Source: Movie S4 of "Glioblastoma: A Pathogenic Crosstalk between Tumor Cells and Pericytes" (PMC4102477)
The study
The authors use mouse xenografts, brain slices and cell co-cultures to ask how human glioblastoma (GBM) cells interact with pericytes, the contractile cells that wrap brain capillaries.

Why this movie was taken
It is part of an in vitro contractility test. Isolated mouse brain pericytes were plated for about 48 h on a deformable silicone sheet coated with human laminin; U87 human GBM cells were then added. Grey is transmitted DIC; wrinkles in the sheet report compression forces generated by cells. Magenta is Far-Red dextran, preloaded into the U87 cells; pericytes are unlabelled. Confocal time-lapse, one field, 10 min between frames, 8 h in total; no clock or scale bar. Marks were added by the authors: yellow dashed line, limit of the area occupied by U87 cells; white arrows, red arrows and red arrowheads, U87 cell extensions; green arrowheads, places on the wrinkling substrate; yellow arrows, wrinkling regions to compare at the border. The final frame is a side-by-side of the first and final time points.

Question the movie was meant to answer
Does the pericytes' wrinkling of the substrate change, or stay the same, over time in the presence of GBM cells, and where?

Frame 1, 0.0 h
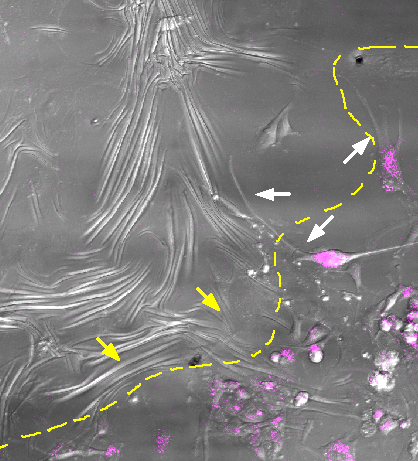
Pericytes here are pulling hard on their substrate. In brain capillaries these cells wrap the endothelium, and their actomyosin tone can help set vessel calibre. On this sheet, that same machinery pulls through adhesions to laminin and buckles the silicone. Because the sheet is elastic, wrinkles should persist only while force is maintained, so they give a running readout of tone. The experiment asks whether that tone changes when U87 glioblastoma cells arrive, and whether any change depends on their proximity.

At this first time point, long, dense wrinkle bundles fill the territory outside the U87 zone, some converging on a node, which suggests strong, sustained contraction, probably by several unlabelled pericytes whose outlines are hard to see. Dextran-loaded U87 cells range from rounded clusters to spread, elongated cells. One spindle-shaped cell at the border already sends a thin process beyond it, alongside the wrinkled region, so contact with pericytes is plausible but not resolved.

Wrinkles are sparser and fainter within the U87 area, although some cross its lower border. That could mean pericytes there have already relaxed, or simply that fewer settled there; one frame cannot decide. The border wrinkles, still prominent now, are the baseline to follow.

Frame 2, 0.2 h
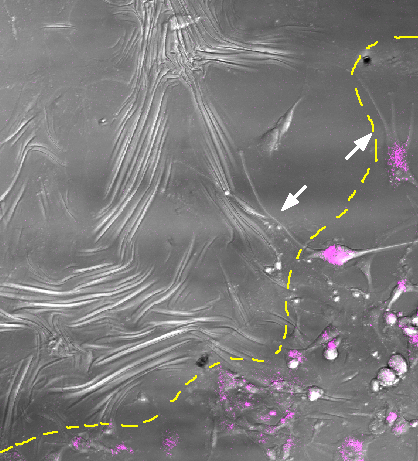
Pericytes keep the sheet under strong compression, but they are redistributing that force within 10 minutes. That is fast enough for changes in actomyosin activity or adhesion strength, without any need for new gene expression. The large node and its long bundles persist once the whole-field drift is discounted. Below it, the upper part of the central fan has faded, while the bundles beneath have regrouped into fewer, still prominent folds. Folds running into the lower edge of the U87 zone look shorter and weaker. This could be early relaxation, but the fan lies away from the border, so ordinary pericyte remodelling explains the changes equally well.

The border U87 cell keeps its long process beside the wrinkled bundle, with no clear advance of its tip. Outside the zone, an unlabelled triangular structure, possibly a pericyte with its local folds, has narrowed into a spindle. The redrawn boundary is not evidence of tumour cell movement. A tumour effect would require sustained, border-biased loss.

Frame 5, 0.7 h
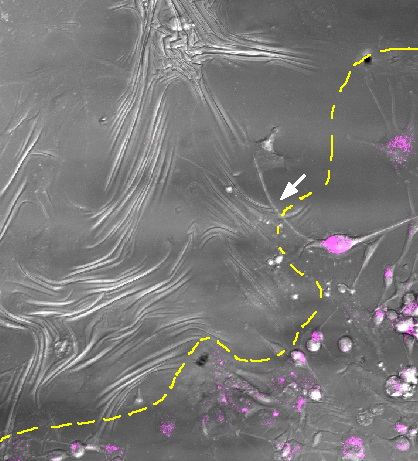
Pericytes are losing tension along one of the fold systems facing the tumour cells, while still pulling hard elsewhere. The bundle running from the node toward the border U87 cell now fades about halfway, leaving only faint, fine folds beyond. The node itself stays tightly crumpled, and its sideways bundle remains strong. Weaker adhesions or lower myosin activity at that end of the pericyte could explain such a local loss. It is not a uniform border effect, though: new curved folds have formed across the U87 process, so some force has been redirected.

The U87 process persists without clear tip advance. The neighbouring unlabelled cell, possibly a pericyte, kept its long tail until the last 10 minutes, then became compact close to the process tip; contact is unresolved. Farther up, another U87 cell has extended a process toward the pericyte territory, showing that tumour cells are actively probing. Sustained loss at the border remains to be shown.

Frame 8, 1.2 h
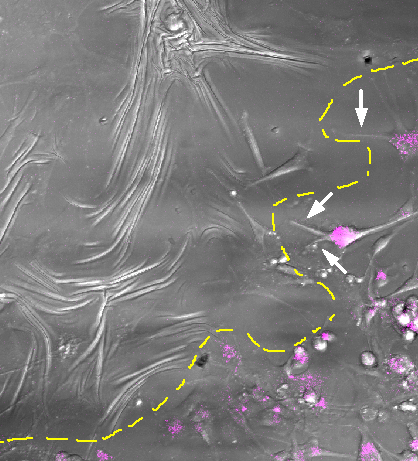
Pericytes facing the tumour cells are now losing grip on the sheet in a more border-biased way. The fine folds between the border U87 cell and the lower U87 zone fade first, leaving nearly smooth silicone. The curved folds across the U87 process last longer, then largely vanish in the final 10 minutes, so that redirected force was transient. Reduced myosin activity or adhesion release would both unload the sheet this quickly.

Farther away, the node and its long bundles still hold tension. The lower central folds regroup into a new branching bundle and those at the far side thin, so remodelling is not confined to the border.

The border U87 cell retracts its long process as a shorter second one remains below it, while the U87 cell farther up lengthens its own toward the pericytes. The compact unlabelled cell re-spreads into a spindle. The lower folds began fading before clear retraction, so tumour contact or secreted signals could contribute; neither is shown.

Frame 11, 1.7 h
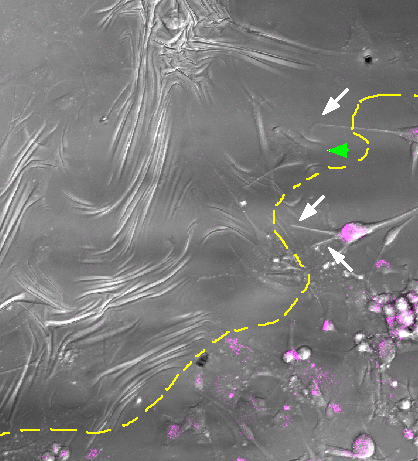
Pericytes are shifting force rather than simply relaxing, and the tumour border now shows both loss and gain of tension. The bundle slanting from the node toward the border U87 cell holds until 1.3 h, then fades and shortens to a few curved folds. The node stays crumpled, but its sideways bundle splays into separate folds, as expected if the force is spread over more adhesions.

New folds rise near the upper U87 cell's process in the last 10 minutes, as its tip reaches farther out while the cell body moves back. The nearby unlabelled triangular cell thins over the same period; it may be a pericyte pulling anew, though U87 traction is also possible. Curved folds beside the border U87 cell strengthen again, so the earlier smoothing there was partly reversible. That cell keeps both processes, its upper tip nearly fixed.

Folds at the lower U87 border remain strong, so proximity alone does not abolish contraction. The distant branching bundle also reorganises, losing its stem.

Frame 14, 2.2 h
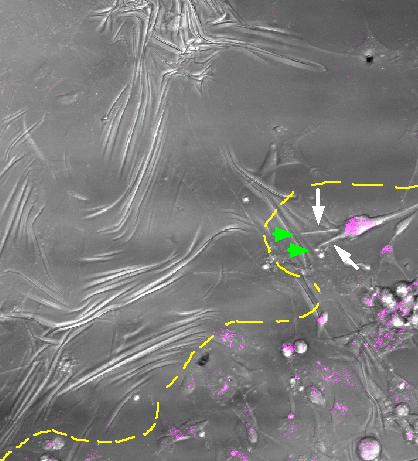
Tension is being built along the tumour border rather than lost there. A long fold system now runs past both process tips of the border U87 cell, linking the folds above to a small, dextran-loaded U87 cell below. Its lower part thickens first, as that small cell elongates and shortens again, and the stretch past the tips strengthens last. A hidden pericyte could be contracting there, but pull from the small U87 cell is also plausible. The border cell's upper process shortens slightly while its lower one stays.

The upper U87 cell withdraws its process by 1.8 h, and the folds near it largely vanish by 2.0 h. That order ties those folds to its presence, without showing which cell pulled. The unlabelled triangular cell nearby has spread again with few wrinkles.

Farther out, pericytes consolidate force: the central bundle joins the curved folds near the border, and the node's sideways folds merge. The slanting bundle thins, so remodelling remains general.

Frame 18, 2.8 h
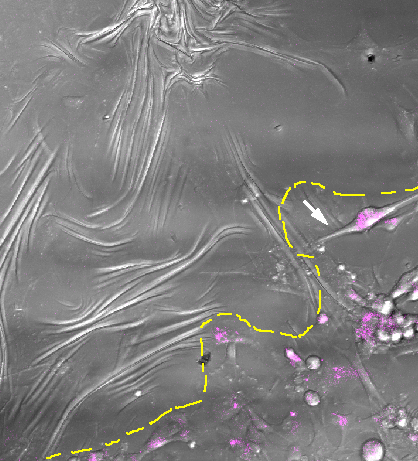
Contraction at the tumour border does not follow the border U87 cell's probing. Its upper process shortens by 2.5 h and is gone by 2.7 h, while the lower one keeps its tip almost fixed, yet the fold system past them persists. That system thickens up to 2.5 h, then narrows in its upper part and splits at its lower end by 2.8 h, one branch still reaching the small U87 cell and another bending toward the U87 cluster. The small cell becomes compact meanwhile, so its pull alone is a less likely source. The unlabelled triangular cell narrows into a spindle and shifts onto the upper folds, where it probably adds force if it is a pericyte.

Deeper in the U87 zone, fine folds below the cluster largely smooth out, a candidate local loss of tone. Away from the tumour, pericytes strengthen their grip: folds at the far side thicken, curved folds appear at the foot of the long bundle descending from the node, and the node's sideways folds merge into one longer, bent ridge.

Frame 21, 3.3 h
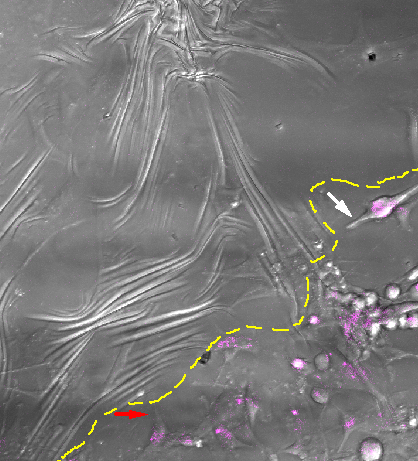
Pericytes are reconnecting the tumour border to their main contractile hub. The border fold system extends upward by 3.2 h and, by 3.3 h, runs as several long bundles from the node's lower edge, close to the path where the slanting bundle faded earlier. That loss was therefore reversible. Renewed myosin pull, or new adhesions joining neighbouring contractile regions, could explain the link.

At the tumour end, the branch bending toward the U87 cluster largely disappears by 3.2 h, although another still reaches the small U87 cell. This unloading begins before the border U87 cell shortens its remaining process in the last 10 minutes, so that retraction cannot have started it.

Elsewhere, far-side folds thin, the curved folds beneath the node mostly vanish, and its sideways ridge shortens. The long fold by the lower border breaks into shorter, arched ones as a faint U87 extension is marked nearby; tumour influence there is possible, but relaxation away from the border argues against attributing every loss to contact.

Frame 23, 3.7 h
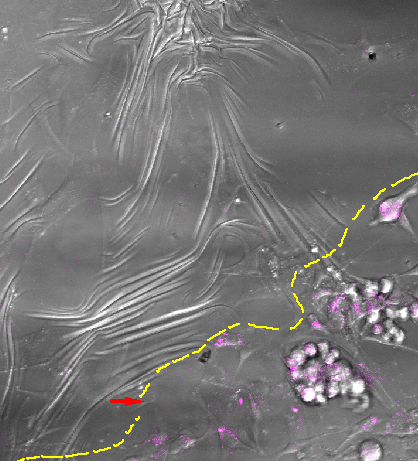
Pericytes shift the tumour end of the border fold system rather than slackening it throughout. By 3.5 h the strands toward the small U87 cell have mostly faded, and by 3.7 h the sheet beside it is nearly smooth. Neighbouring strands hold, keep their link to the node and still end beside the U87 cluster. Adhesion release at one end, or less myosin pull there, could explain the local loss.

The small U87 cell changes at the same place. It is round until 3.3 h, but by 3.5 h its dextran spreads beyond the bright body, and by 3.7 h the label lies in an adjoining, previously unlabelled structure. The authors' enlarged Movie S7 reads this as a tumour cell merging with a pericyte; spreading of the one U87 cell cannot be excluded. Fold loss and dextran spread both appear by 3.5 h, so their order is unresolved.

A compact clump of rounded U87 cells is present by 3.5 h, probably a floating aggregate that settled, since ten minutes is far too short for proliferation. The border U87 cell shrinks its process to a stub mainly in the last 10 minutes, after the unloading began. Arched folds along the lower border thin, while pericytes farther out join two fold segments into one ridge from node to central fan, and the node's sideways ridge splays.

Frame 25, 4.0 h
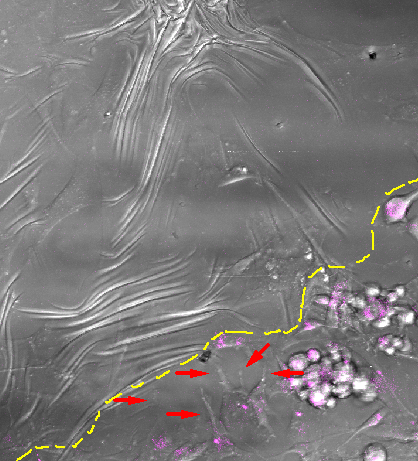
Pericytes abruptly lose the connection they had built between the node, the central fan and the tumour border. At 3.8 h most of these folds still hold, but by 4.0 h the ridge and its arched link to the fan are gone, and the border folds are reduced to thin fragments. The wrinkled share of the sheet between node and border falls to about a third in these 10 minutes. The compact unlabelled body where these folds met, which had barely moved before, jumps toward the node by about a quarter of the distance between them, with one short fold beside it. It is probably a pericyte recoiling. Recoil in that direction means node-side pull outlasted the pull toward fan and tumour, so a shared anchor on that side may have failed through adhesion release or detachment; a rapid local drop in myosin pull could do the same.

The node keeps its other bundles, and its outer sideways folds consolidate into a stronger ridge. Along the lower U87 border, a long fold persists beside tumour cells, with several U87 extensions marked inside the zone. The body that took up the small U87 cell's dextran has spread into a spindle with thin processes, so whatever formed it is alive. No U87 process visibly reaches the collapsed ridge, so tumour influence remains possible, but direct contact there is not shown.

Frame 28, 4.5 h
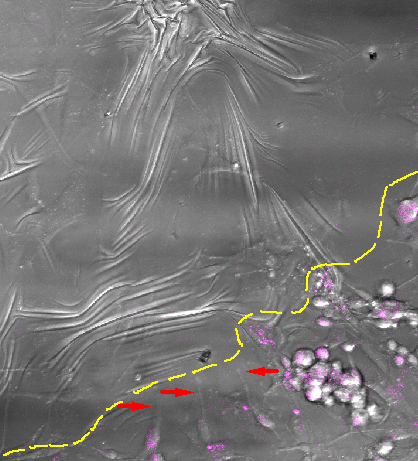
Pericytes rebuild much of the tension lost in the collapse, so their contractile machinery was still intact. New folds descend from the node's arch by 4.2 h, pass the compact unlabelled body, and by 4.5 h form a strong bundle toward the border. That recovery weakens my suggestion of lasting pericyte detachment and favours quick re-adhesion or renewed myosin pull. The lower stretch thickens between 4.2 and 4.5 h and ends beside a granular, dextran-loaded U87 cell, which could itself be pulling or providing an anchor.

Along the lower U87 border, contraction fails instead. The long fold there is still strong at 4.2 h but mostly gone by 4.3 h, and only short, weak folds remain above the border at 4.5 h. The nearby U87 cell shifts away during the same 10 minutes, while marked extensions lie close by. Tumour contact or signalling may have contributed, but their order is unresolved. Farther away, the central fan largely holds and the node's sideways ridge splays, so the clearest loss is at this border.

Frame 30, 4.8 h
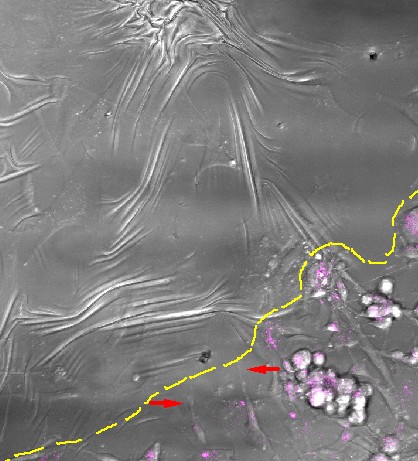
Pericytes keep contracting but lose grip where the rebuilt border bundle met the granular U87 cell. The bundle still runs into the U87 zone at 4.5 h, thins by 4.7 h, and by 4.8 h frays into finer folds that stop just short of that cell, while its stretch nearer the node's arch stays strong. This pattern suggests adhesion release or lost anchorage at the tumour end, rather than a general shutdown of myosin.

The central fan weakens too: its upper folds shorten from the border-facing side by 4.7 h, and its link to the node's arch is interrupted by 4.8 h. Its main fold still reaches a dispersed U87 cell at the border, so tumour proximity is still compatible with tension.

Along the lower border, weak folds thin slightly without recovering, even as one U87 cell withdraws its long process and another shortens. Any influence there does not reverse quickly on withdrawal. Far from the tumour, the node's sideways folds consolidate into one ridge, so contractility persists.

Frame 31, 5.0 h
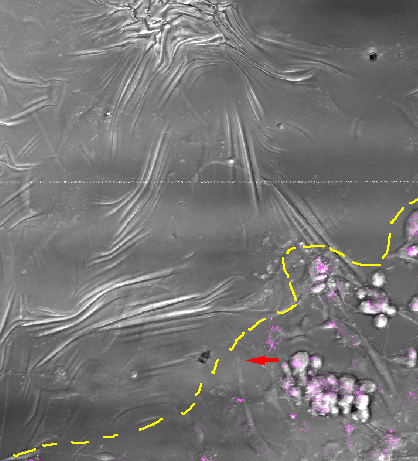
Pericytes regain tension at the frayed end of the border bundle while losing it where the central fan meets the tumour. The bundle, which stopped short of the granular U87 cell at 4.8 h, is now thicker and runs past that cell's side toward the compact U87 clump. The earlier loss of anchorage was therefore brief. Re-adhesion or renewed myosin pull could explain this, although U87 cells may supply an anchor, and a cell process lying along the same path makes the fold's exact end uncertain.

The central fan's main fold, by contrast, splits into several, and its end beside the dispersed U87 cell thins to a faint trace. That cell barely moves, so its advance is an unlikely trigger. Deeper folds stay strong, pointing to local unloading.

Along the lower border, one U87 process is no longer distinct, yet only a faint arched fold appears, so contraction there has not substantially recovered. The node remains tightly crumpled, with stronger folds on its far side.

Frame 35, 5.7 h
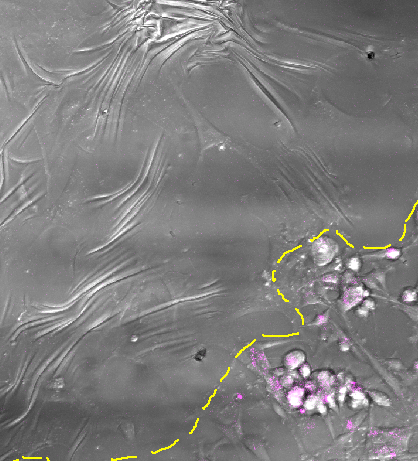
Pericytes are reorienting their pull, and the fold systems facing the tumour lose reach at their border ends. The steep middle folds of the border bundle largely vanish between 5.2 and 5.3 h, while a straight fold from the node lengthens beside them, so force is partly rerouted. The compact unlabelled body there re-spreads into a triangle with long thin processes, suggesting an intact, re-adhering cell, probably a pericyte, that is pulling less.

The bundle's lower stretch stays distinct until 5.5 h, then fades to fine folds ending short of the U87 zone. A large, rounded granular cell occupies its tumour end from 5.3 h. Dextran there falls by about half in the preceding 10 minutes, so either the granular U87 cell rounded up and lost label, or an unlabelled cell, possibly a rounded pericyte, has taken its place. A changed anchor could weaken the bundle, but upstream folds fail in the same interval, so it is not a sufficient explanation.

The central fan's border-facing folds shorten mainly after 5.3 h, while new steep folds develop on its far side. The lower border remains nearly smooth, making that loss the most sustained so far, whereas the node still contracts strongly.

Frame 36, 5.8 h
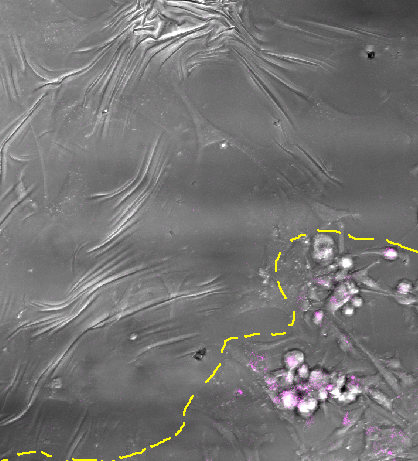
Pericytes lose more tension at the tumour end of the border bundle while consolidating it in the central fan. The bundle's fine lower folds, which nearly reached the U87 zone at 5.7 h, are now mostly gone, leaving one short, sharper fold higher up. A flat, unlabelled cell with thin processes is now visible where they ended. It may be a pericyte that has stopped compressing the sheet yet remains spread, which would favour reduced myosin pull over detachment, but a U87 cell with little dextran cannot be excluded.

The large granular cell nearby, itself now almost without dextran and of uncertain identity, narrows without visibly reaching these folds, so direct contact is not shown. The straight fold from the node thins and splays, so the rerouted force was brief.

In the central fan, by contrast, two fold segments join into one long ridge that keeps its border-facing reach, and the shorter folds below it merge. The lower border stays nearly smooth, extending its sustained loss, while the node still contracts strongly.

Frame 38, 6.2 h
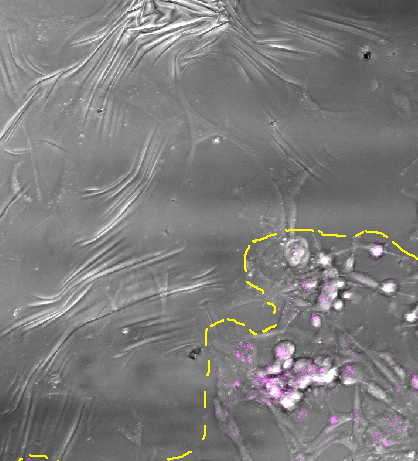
Pericytes lose the link between the node and the tumour border again. At 5.8 h a long bundle still descends from the node to the short, sharp border fold; by 6.2 h it stops close to the node, leaving nearly smooth silicone before a fainter remnant of that fold. Folds on the node's far side sharpen meanwhile, so contractile force has probably been redirected rather than switched off.

The flat unlabelled cell beside the border is still spread at 6.0 h, but at 6.2 h a narrow process runs from beside the large granular cell to near the fold remnant. Either the flat cell elongated or a cell of the clump extended; the process has no clear dextran, and contact is unresolved. Weakening was under way by 6.0 h, so this process is unlikely to have started it.

The central fan keeps its long ridge, and its upper folds reach further toward the border. Steep folds strengthen modestly at the far end of the lower margin, but most of that border stays nearly smooth even where the marked U87 area has receded. Withdrawal of the tumour cells has therefore not yet restored tension along it.

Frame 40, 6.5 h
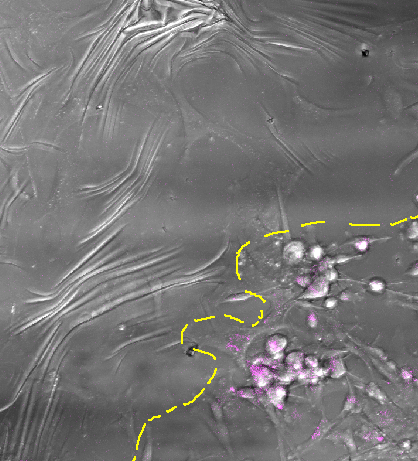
Pericytes build tension in the central fan, right up to the tumour border, while the stretch between node and border stays slack. By 6.5 h the fan's upper folds reach farther and a new curved fold rises at its border-facing end, so more force is transmitted there. A dextran-bearing, spindle-shaped U87 cell pushes out toward this end over the same interval. Pericyte contraction is the likely source because the fan is continuous, but U87 traction or anchorage could add to the curved fold. An approaching tumour cell therefore does not immediately relax this region.

The process beside the large granular cell is narrower and shorter than at 6.2 h. The straight fold beyond it keeps its length and contrast, and only the fine folds beside it thin, so this withdrawal brings neither recovery nor clear further loss.

Along the lower margin, steep folds strengthen by 6.3 h and persist, so tension there is at least partly recoverable. Away from the tumour, the node's sideways ridge holds until 6.3 h, then breaks from the node by 6.5 h as folds beneath lengthen. Remodelling still occurs without nearby U87 cells.

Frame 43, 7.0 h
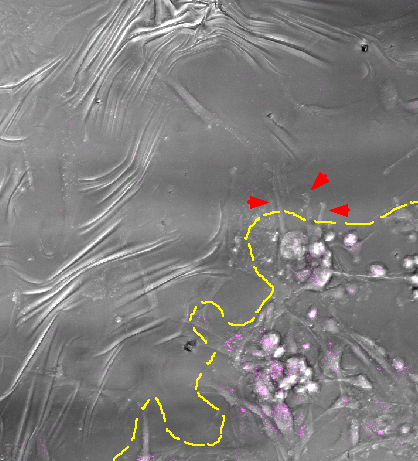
Pericytes concentrate tension in the node and along the lower tumour border, while the stretch between node and border slackens further as U87 cells probe into it. The compact U87 clump, which had one process beyond its edge at 6.5 h, shows a second by 6.8 h and a third by 7.0 h. The last border fold ahead of them is still long and sharp at 6.7 h, then shortens by 6.8 h and further by 7.0 h. Its loss therefore accompanies the advance rather than preceding it. Smooth sheet still separates the visible tips from the fold, so contact is not shown; secreted signals, extensions too thin to see or independent relaxation could all explain it. The unlabelled triangular cell, probably a pericyte, narrows into a spindle without raising clear folds, consistent with weak pull.

In the central fan, the upper fold sharpens as the lower ones splinter. Its curved border fold persists after the spindle-shaped U87 cell shortens and shifts away, so that cell's traction was not needed to maintain it. New steep folds near the lower border extend its recovery, even as a U87 process lies close by, and the node rebuilds a long sideways ridge.

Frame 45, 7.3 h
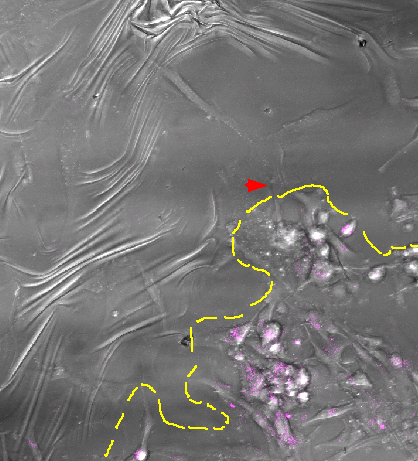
Pericytes restore tension between the node and central fan while the tumour-facing stretch goes slack. The gap below the node persists at 7.2 h, but by 7.3 h fine folds run continuously from its underside into the fan's upper bundle. Such quick linking fits renewed myosin pull or fresh adhesions, and shows that contractility is preserved away from the U87 border.

The last short fold ahead of the compact U87 clump still stands at 7.2 h and is gone by 7.3 h. A flat, granular unlabelled cell or process now lies close by without wrinkling the sheet, consistent with a spread pericyte pulling weakly, though its identity is uncertain. Two of the clump's three processes give way to a broader, spread U87 protrusion in the same 10 minutes, but contact with the lost fold is not visible.

At the fan's border end, the curved fold breaks into two shorter, still sharp pieces as the clump's granular edge moves slightly closer. Tension there is reorganised rather than abolished, and the lower border keeps its steep folds.

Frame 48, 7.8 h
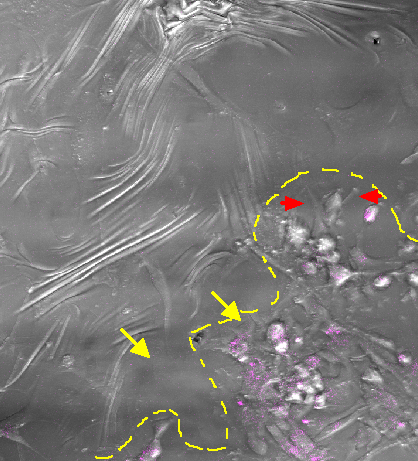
Pericytes renew tension beside the compact U87 clump but lose it along the lower tumour border. Fine, steep folds appear next to the clump by 7.5 h, multiply by 7.7 h, and by 7.8 h extend up to the tail of the unlabelled spindle cell. That alignment supports its being a pericyte that has resumed pulling, though U87 anchorage could contribute. The clump's leftmost process draws back by 7.7 h and its neighbour shortens by 7.8 h, both after the folds began, so their withdrawal did not start this recovery.

Along the lower border, the upper fold still stands at 7.7 h but is reduced to faint traces by 7.8 h, and the steep folds farther out fade. The recovery seen there was therefore temporary. A nearby U87 cell shortens its process without visibly reaching the lost fold, so local relaxation fits, but contact is not shown. The node and central fan's paired ridges stay strong, ruling out general contractile failure.

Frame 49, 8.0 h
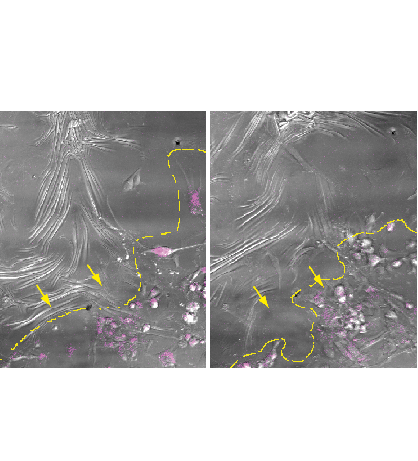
Over nearly eight hours, pericytes end up with a net loss of tension along the tumour border but remain contractile farther away. This frame sets the first time point beside the 7.8 h image, so it sums up the change rather than adding a later state.

Long, dense folds ran beside the lower U87 border at the start, covering about a third of the sheet there; by the end they cover less than a tenth. The stretch between node and border, once crossed by the slanting bundle, loses a similar share, although a few folds persist beside the compact U87 clump. The node is as wrinkled as before or more so, and the central ridge is strong. Some bundles below the node have thinned too, so the bias is regional, not absolute.

Lower myosin activity or weaker adhesion in pericytes near U87 cells could explain this, through contact or secreted signals. The smoothed lower area now lies largely outside the marked U87 limit, so continuous occupation is not needed. Repeated partial recoveries argue against simple pericyte death. In the authors' pericyte-only Movie S3, folds between nodes also thin by more than half while the nodes persist. Regional relaxation alone therefore does not prove a tumour effect; its alignment with the U87 border is the suggestive part.

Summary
Pericytes pull through actomyosin and laminin adhesions, buckling the elastic silicone, so wrinkles report force held moment to moment. At 0 h they hold dense bundles from a node, through a central fan, to the U87 border. By 1.7 h the bundle slanting toward the border fades, but a new border system builds by 2.2 h and reconnects to the node by 3.3 h. Dextran-loaded U87 cells extend and withdraw processes throughout, without a consistent link to wrinkle loss. Between 3.3 and 3.8 h dextran from one small U87 cell passes into an adjoining unlabelled body, which the authors' Movie S7 reads as merging with a pericyte.

At 4.0 h the node, fan and border connection collapses, and an unlabelled cell recoils toward the node. The border bundle is rebuilt by 4.5 h, while the lower border has lost its long fold and keeps slackening until about 6.0 h. The border bundle shrinks again from 5.2 to 7.3 h. The lower border recovers to about half its starting wrinkle cover between 6.3 and 7.0 h and fades by 7.8 h, as new folds rise beside the U87 clump. At 7.8 h, the last state shown, the node and a strong central ridge persist. Renewed myosin pull or re-adhesion could explain the recoveries; the movie cannot separate them.

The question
Wrinkling changes: pericytes show a net loss of tension near the U87 cells, while contraction persists farther away. The final side-by-side shows this best. Along the lower border, folds covering about 32% of the sheet at 0 h cover about 9% at 7.8 h, and the stretch between node and border falls from about 26% to 6%, whereas the node rises from about 31% to 39%. The 4.5 and 6.2 h frames show the lower border already weakened.

The answer is clear for change and location in this field, but only partial for cause. Losses were uneven and partly reversible, distant bundles also thinned or moved, and the field drifted. In the authors' pericyte-only Movie S3, folds between nodes also thin by more than half while the nodes persist, so regional relaxation happens without tumour cells. Without a matched control, pericyte labels or replicate fields, a tumour effect is supported but unproven.

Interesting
1. Border tension collapsed at 4.0 h and was substantially rebuilt by 4.5 h. At the collapse an unlabelled cell jumped about a quarter of the way to the node, so node-side pull outlasted the pull on the tumour side. Pericytes may switch between adhesion or myosin states rather than lose contractile capacity. I am confident of the recoil and recovery, not their mechanism. Imaging myosin and focal adhesions in labelled pericytes during traction measurements would separate these.

2. The last fold ahead of the U87 clump shortened from 6.8 h as new processes advanced, without visible contact, and the lower border ended smooth largely outside the marked U87 limit. Secreted signals or a lasting effect of earlier contact are possible. Confidence is low to moderate, because thin processes could be missed. U87-conditioned medium and U87 removal would test this.

3. Some folds ended beside U87 cells (2.2 and 4.5 h), while a spread, unlabelled triangular cell raised few wrinkles (6.2 h). Tumour cells might anchor or add force, and some pericytes may stay spread while pulling weakly. The folds beside the small U87 cell faded as its dextran entered the neighbouring body (3.5 h), so merging could also change force locally. Confidence is low because identities are uncertain; the granular cell at the bundle's end lost most of its dextran at 5.3 h. U87-only sheets, stably labelled pericytes and laser ablation at fold ends would help.

